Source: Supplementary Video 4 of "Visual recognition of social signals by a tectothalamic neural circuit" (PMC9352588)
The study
The authors ask how the brain of young zebrafish detects the movement of other fish, using activity mapping, two-photon calcium imaging, electron microscopy and ablations.

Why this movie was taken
It is an example recording from one juvenile (17-22 days old), awake and held in agarose under a two-photon microscope. Almost all neurons carry nuclear GCaMP6s (elavl3:H2B-GCaMP6s; grey, brighter when calcium rises). A black dot circles the fish's head on a screen below, jumping at 0.75-6 Hz or moving continuously (60 Hz), with dot diameters of 2, 4 or 8 mm; each stimulus lasts 22.6 s, then a 20 s break. Text at top left gives dot size and bout frequency when present. The six panels are planes recorded together, at dorsoventral positions 230, 254, 278 (top), 310, 330 and 340 µm (bottom) in the reference brain. The imaged volume includes optic tectum, thalamus, pretectum, nucleus isthmi and habenulae; none is labelled. Time is downsampled to 0.5 Hz and smoothed; no clock. Scale bar 100 µm.

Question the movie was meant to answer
Does neuronal activity change with the dot stimuli, and if so, in which planes and for which stimuli?

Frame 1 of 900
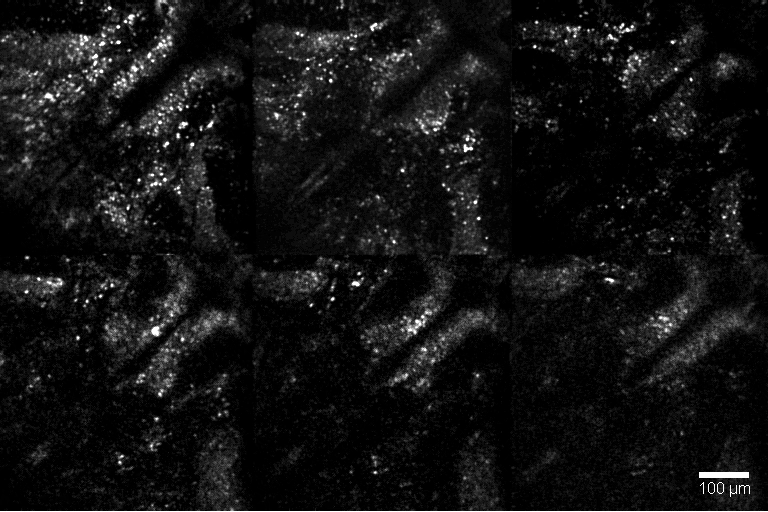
The movie films part of an awake juvenile zebrafish's visual brain, where nearly every neuron reports its calcium from inside the nucleus. When a neuron fires, calcium enters the soma and spreads into the nucleus, so H2B-GCaMP6s brightens; the signal rises and decays over seconds and reports sustained activity rather than single spikes. Each small spot is therefore one cell body, and the dark territories between cell layers are probably neuropil, fibre tracts or ventricle, which contain few labelled nuclei.

Retinal ganglion cells normally send visual signals to the tectum, pretectum and thalamus, and the tectum exchanges signals with the nucleus isthmi. The experiment asks which of these cells respond to a dot whose jumps can mimic the swim bouts of another fish, and whether dot size and bout frequency matter.

No stimulus text is present, so the brain is probably in a no-dot period. Neurons are unevenly bright: packed bands flank an oblique cell-poor gap, perhaps the ventricle or midline, and scattered bright nuclei stand out in the more dorsal planes, while the deepest plane is mostly dim. These cells may be spontaneously active or simply express more indicator, and depth also dims the signal; one frame cannot separate these, so this serves as the baseline.

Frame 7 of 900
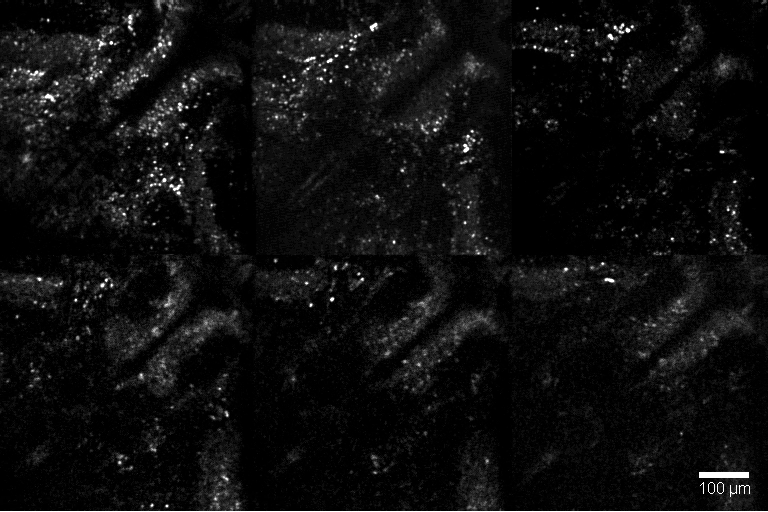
Without any dot on the screen, calcium falls in many neurons over about 12 s. H2B-GCaMP6s drops by roughly a quarter to a third in the packed cell bands flanking the oblique gap, at every depth from 230 to 340 µm, and by more (about 40-60%) in two compact groups beside the gap at 278 µm; the very bright nucleus at 310 µm and the bright cells at 330 and 340 µm sink toward their neighbours. The fade is already under way by frame 3, a speed that fits nuclear calcium clearing after a burst of firing. That burst preceded the movie, perhaps spontaneous or triggered by the scanning laser switching on, so frame 1 was probably not a resting baseline.

Other neurons stay bright, including scattered dorsal cells, which argues against uniform bleaching. In the 230 µm plane, the set of bright nuclei around the cell-poor pocket changes within the first few frames, then holds. A slight brain movement bringing different nuclei into focus could explain this and some of the dimming, so these changes are not evidence of a visual response.

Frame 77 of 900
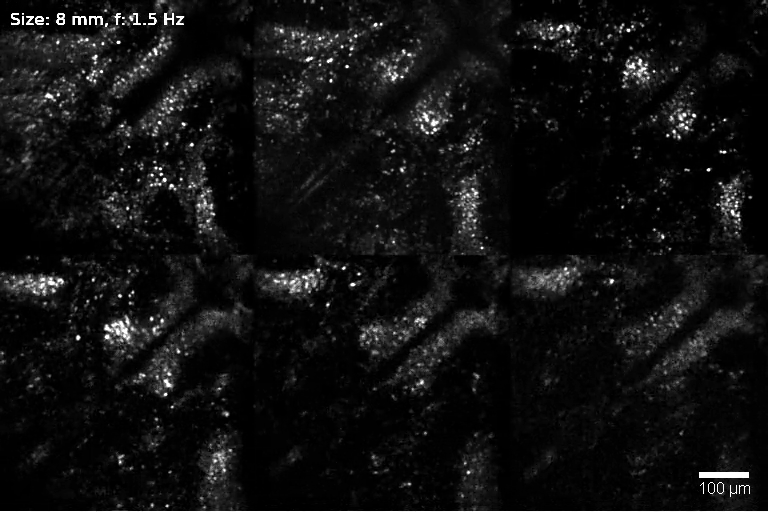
Two compact groups of neurons facing each other across the oblique gap now switch on with the dot. H2B-GCaMP6s rises there at 254, 278 and 310 µm with both 4 mm, 0.75 Hz dots (frames 13-21 and 55-63), falls in the breaks, and rises again with the present 8 mm, 1.5 Hz dot, to about three times rest at 278-310 µm. The continuous 4 mm dot shown between the two slow ones (33-43) raises the same cells far less. Adaptation is an unlikely reason, because the second slow dot drives them as well as the first; they probably favour jumping motion. They are also bright at frame 65, without text, as nuclear calcium outlasts a stimulus that has just ended.

Their mirror-image placement suggests that the gap is the midline and the groups are paired nuclei, probably thalamic. Long cell bands farther out, probably tectal periventricular layers, behave differently: the continuous 4 mm dot drives them one side after the other (33, then 35-37), at least as strongly as the present 8 mm dot. Cells beside the gap at 340 µm change only slightly and slowly, arguing against a brain-wide arousal signal.

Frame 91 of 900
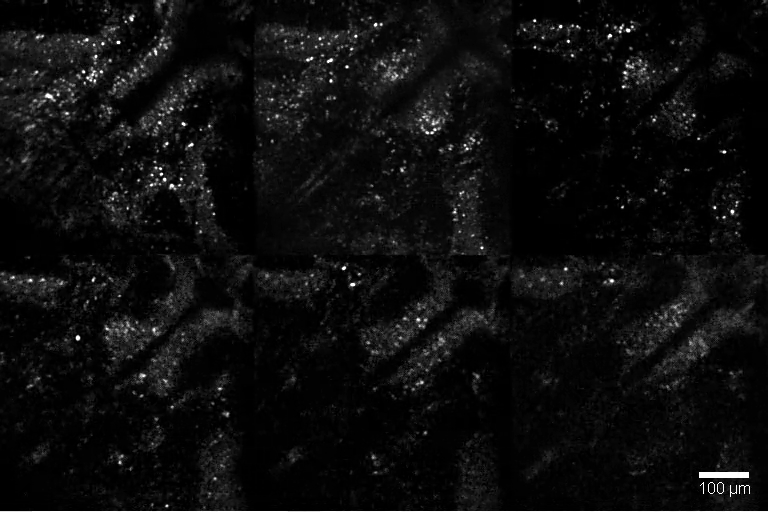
The two cell groups facing each other across the midline and the outer bands now separate by timing. While the 8 mm, 1.5 Hz dot is still on, the paired groups at 254, 278 and 310 µm keep their H2B-GCaMP6s signal. The outer bands do not: one fades between frames 77 and 79 as the opposite one reaches its peak, which then falls by frame 83, when part of the first band starts to brighten again. Such alternation fits retinotopic tectal neurons, activated in turn as the circling dot crosses each eye's receptive fields; retinal projections to the zebrafish tectum are exclusively contralateral in larvae (PMC6884480). Because the bands fall within a few seconds using the same indicator, slow nuclear calcium alone does not explain the sustained signal in the paired groups. They probably pool a wider field or both eyes, or keep firing between jumps.

After the dot disappears, the paired groups dim over several frames, unevenly between sides, as nuclear calcium clears. Cells beside the gap at 340 µm dim by less than a tenth, and scattered dorsal nuclei stay bright, arguing against a global loss of signal.

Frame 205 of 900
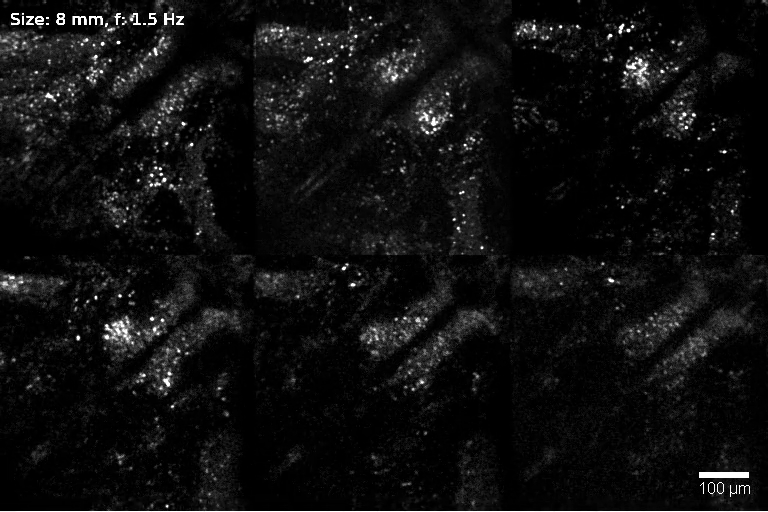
The paired midline groups, probably thalamic, respond to slowly jumping dots of all three sizes, while smooth dots leave them weak. H2B-GCaMP6s at 278 and 310 µm about doubles in one group with the 2 mm, 1.5 Hz dot (frames 119-127), rises a little further with the 4 mm, 1.5 Hz dot (139-149), and is about three times rest with the present 8 mm, 1.5 Hz dot; the partner group rises too. The continuous 2 mm dot (97-107) hardly moves them, and the continuous 4 mm dot (161-171) gives a smaller rise, mostly on one side. The 4 mm, 6 Hz dot is intermediate: one group doubles twice, near frames 181 and 191, with a trough at 186, while its partner stays weak. The preference for slow, bout-like jumping is therefore graded.

The outer, probably tectal, bands answer the smooth and 6 Hz dots strongly. One side peaks at 167 and 183 from 230 to 310 µm, the other before and after each, so the fish was seeing dots that drove the groups weakly. A dim band now may only mean that the dot is elsewhere. The groups' recovery argues against lasting adaptation, and their activity at frame 129 is carry-over from the 2 mm dot. Cells beside the gap at 340 µm again change little.

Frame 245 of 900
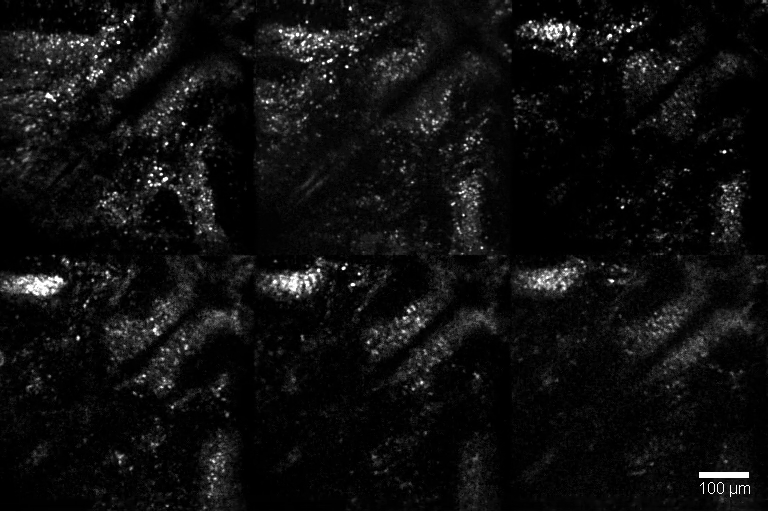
The outer, probably tectal, bands surge with no dot label on screen, one of them more strongly than at any time so far, while the paired midline groups stay weak. Band calcium rises late in the 4 mm, 3 Hz dot (frames 231-233), falls back in the break by 243, then H2B-GCaMP6s surges by 245 on both sides, most intensely on one side at 278-340 µm. Because the signal had already fallen, this is not carry-over. It is probably the onset response to the next dot. Band rises have come progressively earlier relative to the labels, from about 2 s before them in the first four dots to about 6 s before them at the 161 and 225 dots, so the text seems to lag the real stimulus, and temporal smoothing spreads responses slightly.

The paired groups, probably thalamic, hold their signal through the 8 mm, 1.5 Hz dot, then clear after it. The 4 mm, 3 Hz dot drives them only weakly, more clearly in one group, consistent with a preference for slower jumping. Strong band activity is evidently not enough to drive them.

The two bands overlap in time at 211-213 and 231-233, so their alternation is not strict.

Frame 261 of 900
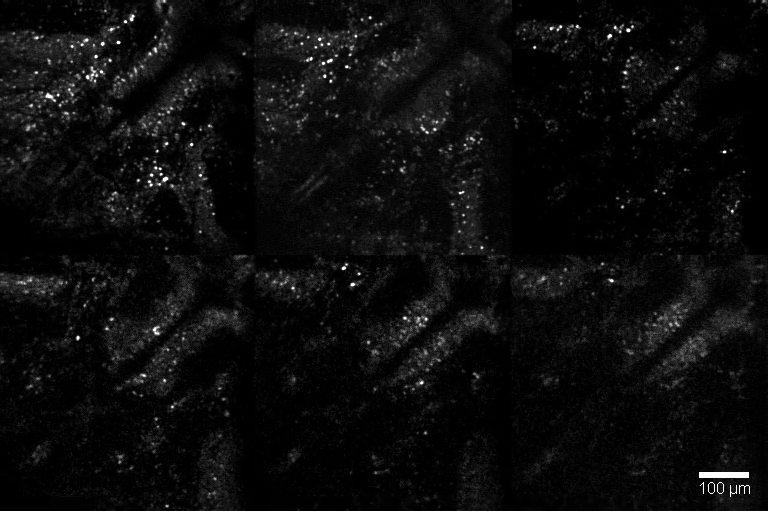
The outer, probably tectal, bands respond to the continuous 8 mm dot in sequence, and the first responds again as the dot's presentation ends. The band that surged at frame 245 is already dimmer by 247-248, while the band on the opposite side reaches its peak, clearest at 230-278 µm. This handover fits a dot moving from one side of the visual field to the other. By 251 the first band has dipped although the dot is still on, but at 255 it recovers to about 70-80% of its first peak at 278 and 310 µm, then fades by 261. That second peak argues against simple adaptation to smooth motion; the dip more likely marks the part of the circle that these cells do not cover, with the dot coming back near its start after about one lap.

The paired midline groups, probably thalamic, show almost no added H2B-GCaMP6s rise and fade through the break. Since the 8 mm, 1.5 Hz dot drove them strongly, size alone is not sufficient; jumping matters. Bright dorsal nuclei at 230 µm and cells beside the gap at 340 µm do not follow this decline.

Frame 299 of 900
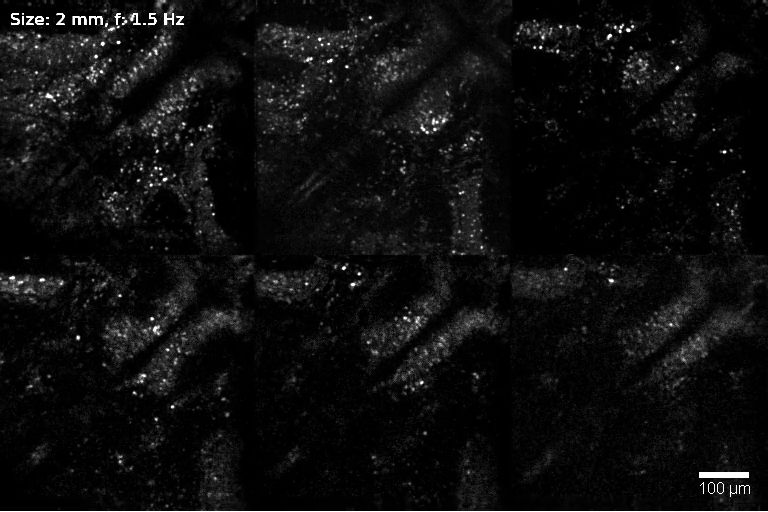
The paired midline groups, probably thalamic, respond again to a 2 mm dot jumping at 1.5 Hz, more weakly than to the same dot at frames 119-127, and their two sides do not peak together. H2B-GCaMP6s in one group is highest at about 291-293 at 254 and 278 µm, just after the outer band on that side (289-291). By 299 that group has dimmed, while its partner, after an early rise, is at or near its highest at 254, 278 and 310 µm (297-299) as the opposite band rises a second time. Each group therefore probably favours the dot on one side of visual space, so my suggestion of wide or two-eye pooling now looks weaker, although the overlap leaves room for some sharing. Nuclei keep their places through 299, which argues against a focus shift as the cause.

Earlier, the 4 mm, 6 Hz dot strongly activated one tectal-like band at 230-278 µm and the group on the same side (frame 274), while the partner group stayed low; both fell in the break. A group can thus respond to faster jumping when the dot is on its side, and single frames can miss a response when the dot is elsewhere.

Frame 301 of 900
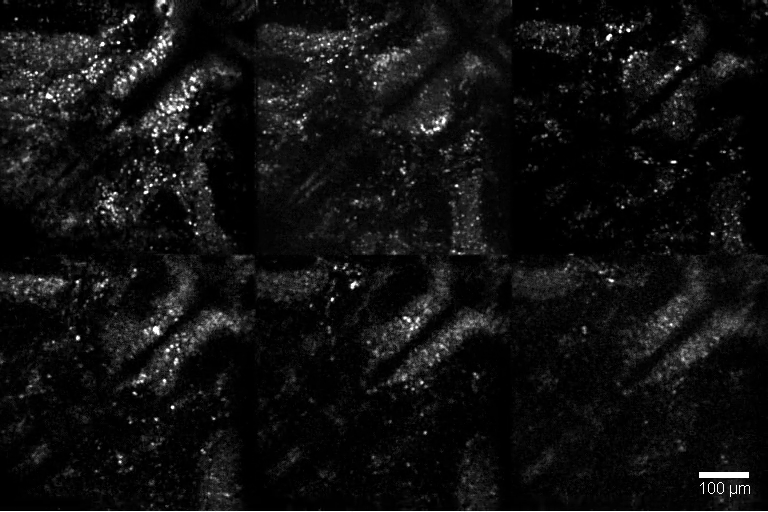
Neurons lining the midline brighten together and abruptly just as the 2 mm, 1.5 Hz dot ends. Between frames 299 and 301, H2B-GCaMP6s rises by about 60-70% in the cell bands on both sides of the midline at 230 µm and by 20-45% in midline cells at 310-340 µm. Cells in the same places were bright when the movie opened at frame 1. The preceding dots ended without such a burst, so this is probably not a response to dot offset. A restart of the recording, with the fish reacting to the scanning laser, would produce both the step and the resemblance; a swim attempt is also possible, though no behaviour is visible.

A small change of focus probably accompanies it. At 310 µm the brightest individual nuclei of one outer, probably tectal, band vanish within this step, and different nuclei appear around the cell-poor pocket at 230 µm, faster than nuclear calcium normally clears. The tissue has not moved sideways, and the midline brightening is too coordinated for focus alone.

The paired midline groups, probably thalamic, remain recognisable at 254 µm, where one keeps a bright crescent, plausibly carry-over from the dot.

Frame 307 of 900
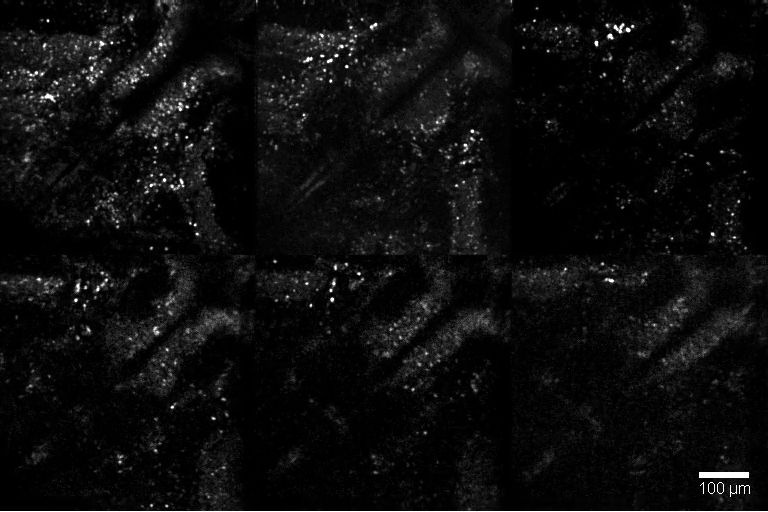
The neurons flanking the midline fall quiet while a different set of neurons becomes active. H2B-GCaMP6s fades over about 12 s in the midline bands at 230 µm, in the bright crescent at 254 µm and in midline cells from 310 to 340 µm, as expected when nuclear calcium clears after a burst of firing. The same territories faded at the same pace after frame 1, which strengthens the idea that frame 301 began a new stretch of recording and that the burst came with its start, perhaps as a response to the laser. An unrelated arousal or swim attempt cannot be excluded.

Meanwhile, compact clusters near the inner ends of the outer, probably tectal, bands brighten by about frame 305 and hold, on one side from 254 to 330 µm and on the other mainly at 254 µm. Their rise follows the midline burst by several seconds, so delayed firing after scan onset, motor-related firing or spontaneous activity could drive them. A lasting focus change may contribute, because different nuclei now stand out. Clusters in similar places were also bright early in the movie, so they need not be a response to the dot that has just ended.

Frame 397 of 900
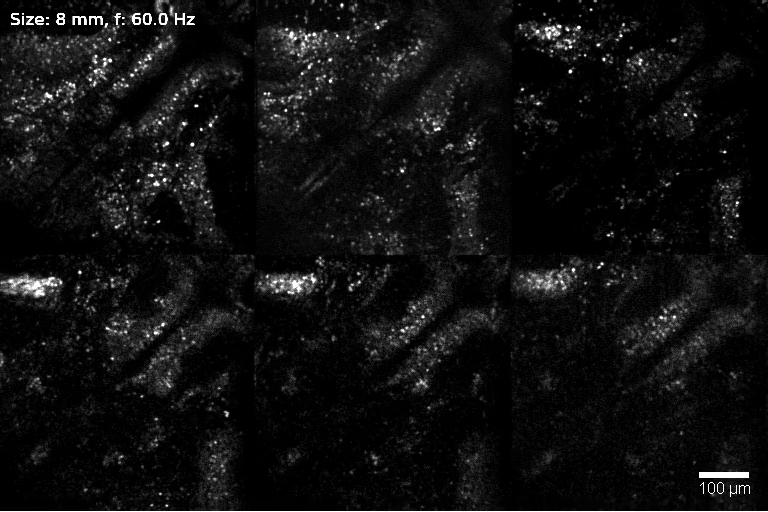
The outer, probably tectal, band on one side now fires strongly as the continuous 8 mm dot returns: H2B-GCaMP6s surges from 254 to 340 µm. This resembles the surge at frame 245 around the start of the same stimulus, so an onset response is favoured over spontaneous firing. The continuous 4 mm and 2 mm dots drive the same two-sided sequence more weakly: this band first (333-335 and 377), the opposite one about two frames later (337 and 379), and the first again as each presentation ends or soon after. The larger smooth dot therefore probably recruits more tectal activity.

The paired midline groups, probably thalamic, rise with the 2 mm, 1.5 Hz dot (359-361), keep some signal into the break (367) as carry-over, and are weak with the 4 mm, 6 Hz and continuous dots. One group also brightens at 278 and 310 µm near 391, in a break, so it can fire without a dot. That activity is fading now, while the dot adds little, consistent with a preference for jumping.

The inner-band clusters of frame 307 have mostly faded by about 322 and do not return after the later dots, which argues against an offset response and fits a passing burst tied to the start of recording, or a focus change.

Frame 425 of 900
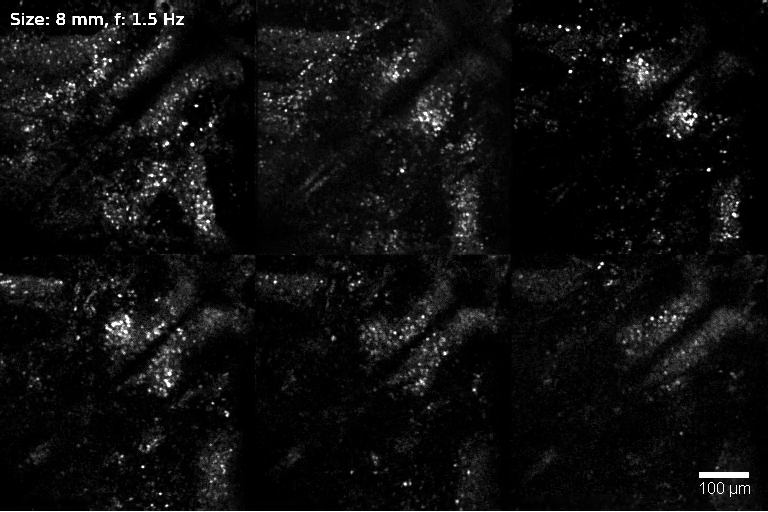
The paired midline groups, probably thalamic, now give the cleanest evidence so far that they select jumping motion, because two consecutive 8 mm dots differ in how they move. The continuous dot drives the outer, probably tectal, bands in sequence: one side is strongest at frames 397-399, the other peaks around 399-401 from 230 to 310 µm, and the first rises again at 407-409 after both have dipped. The paired groups show no clear rise throughout, only fading activity that one of them already had.

With the 1.5 Hz dot, H2B-GCaMP6s is still low at 417 in groups and bands alike. By 419 it surges in one group at 278 and 310 µm, to almost three times rest at 310 µm, as the band on that side rises modestly. The band then falls back by 423, but the group holds its level, and by 425-427 the partner group and its band have joined. Group and band thus start within about 2 s of each other; what differs is that the group stays active. Strong band activity is not sufficient to drive the groups, and they may outlast any one tectal location by integrating successive jumps or pooling wide input.

The order of the two sides repeats the uneven recruitment seen with the 2 mm dot.

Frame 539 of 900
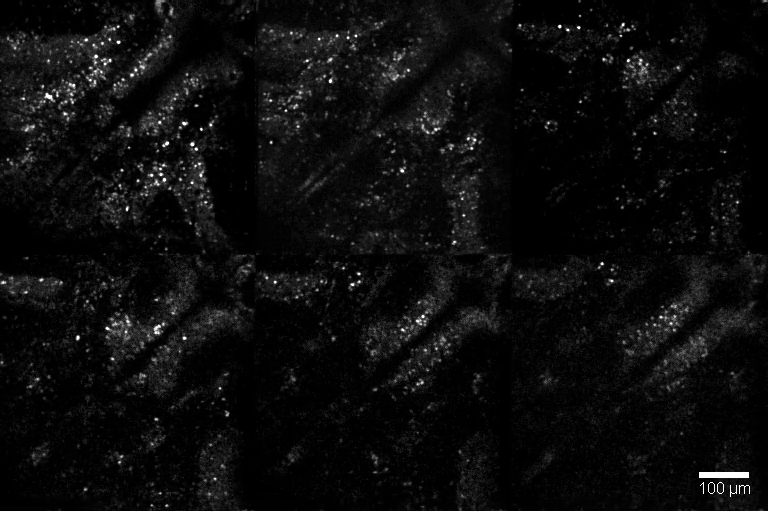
The paired midline groups, probably thalamic, are driven weakly by smooth dots and more by jumping ones across five successive stimuli. The continuous 4 mm dot raises one group at 278 µm near frames 445-447, after it had nearly returned to rest, so this is a real if limited response while its partner adds little; selectivity is not absolute. With the continuous 8 mm dot, one outer, probably tectal, band rises at 461-463 from 230 to 330 µm, and the opposite band then gives the larger response at 469, about four times rest at 278 µm. Both groups stay much weaker. A third strong band response to this stimulus supports a reproducible visual response.

The first 4 mm, 3 Hz dot (483-491) raises both groups, and the 6 Hz dot (503-513) raises them less, one side at a time. Quiet moments at 482, 501 and 520 are therefore breaks, not failures. The second 3 Hz dot (525-535) strongly recruits one group late, at 535, while its partner hardly responds; by 539 that group is still bright at 254, 278 and 310 µm, so this is carry-over. Intermediate frequencies thus give variable, often one-sided responses. Nuclei at 230 µm largely keep their places, arguing against a focus shift.

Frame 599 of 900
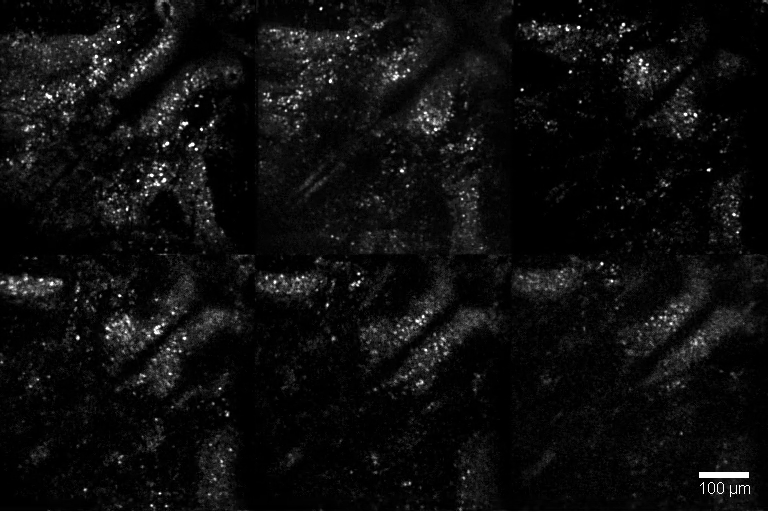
The paired midline groups, probably thalamic, respond in succession to three slowly jumping dots, so the weak activity of the previous stretch was not lasting fatigue. With the 4 mm, 0.75 Hz dot (frames 547-555), H2B-GCaMP6s rises on both sides at 254, 278 and 310 µm, then dims by 559. With the 2 mm, 1.5 Hz dot the rise is smaller: one group brightens by 569-571 and its partner a few seconds later, near 573. The same frequency with a larger dot has given larger responses before, so size probably matters, although dot position also contributes.

The 4 mm, 1.5 Hz dot (589-597) strongly drives that same leading group first, particularly at 310 µm, and its partner peaks at 593-595 with the dot still on. By 599, with the label gone, both remain well above rest and the leading group has dimmed only partly. This again fits recruitment of one side a few seconds before the other, with carry-over.

The outer, probably tectal, bands are modest at 589 but stronger on both sides by 595-599, so the two populations still follow different time courses. Nuclei at 230 µm largely keep their places, arguing against a focus shift.

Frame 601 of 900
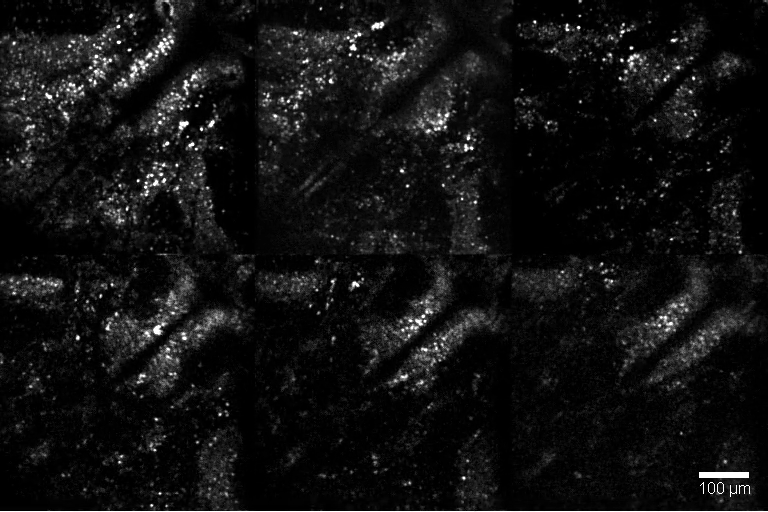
The activity pattern switches abruptly rather than evolving, so this step is probably a join between recordings instead of a response to the vanished dot. Within two frames, H2B-GCaMP6s jumps by about 40-50% in the midline bands at 230 µm and in cells lining the midline at 310 µm, and by less at 330 and 340 µm, while the outer, probably tectal, band on one side dims at 310-340 µm. The probable thalamic groups change little in this step. Nuclear calcium normally changes more slowly, and the data are smoothed in time.

The same switch occurred at frame 301, and frame 1 opened with comparably bright midline cells that faded over about 12 s. That spacing of 300 frames, about 10 min, suggests three recording blocks. Neurons beside the midline may fire when scanning starts, perhaps because the laser is visible or arousing; a small focus difference between blocks could contribute, but the brain has not shifted sideways. A swim attempt or dot offset is a poor explanation for a burst that recurs at such a regular interval. A similar fade next would support a start-up transient.

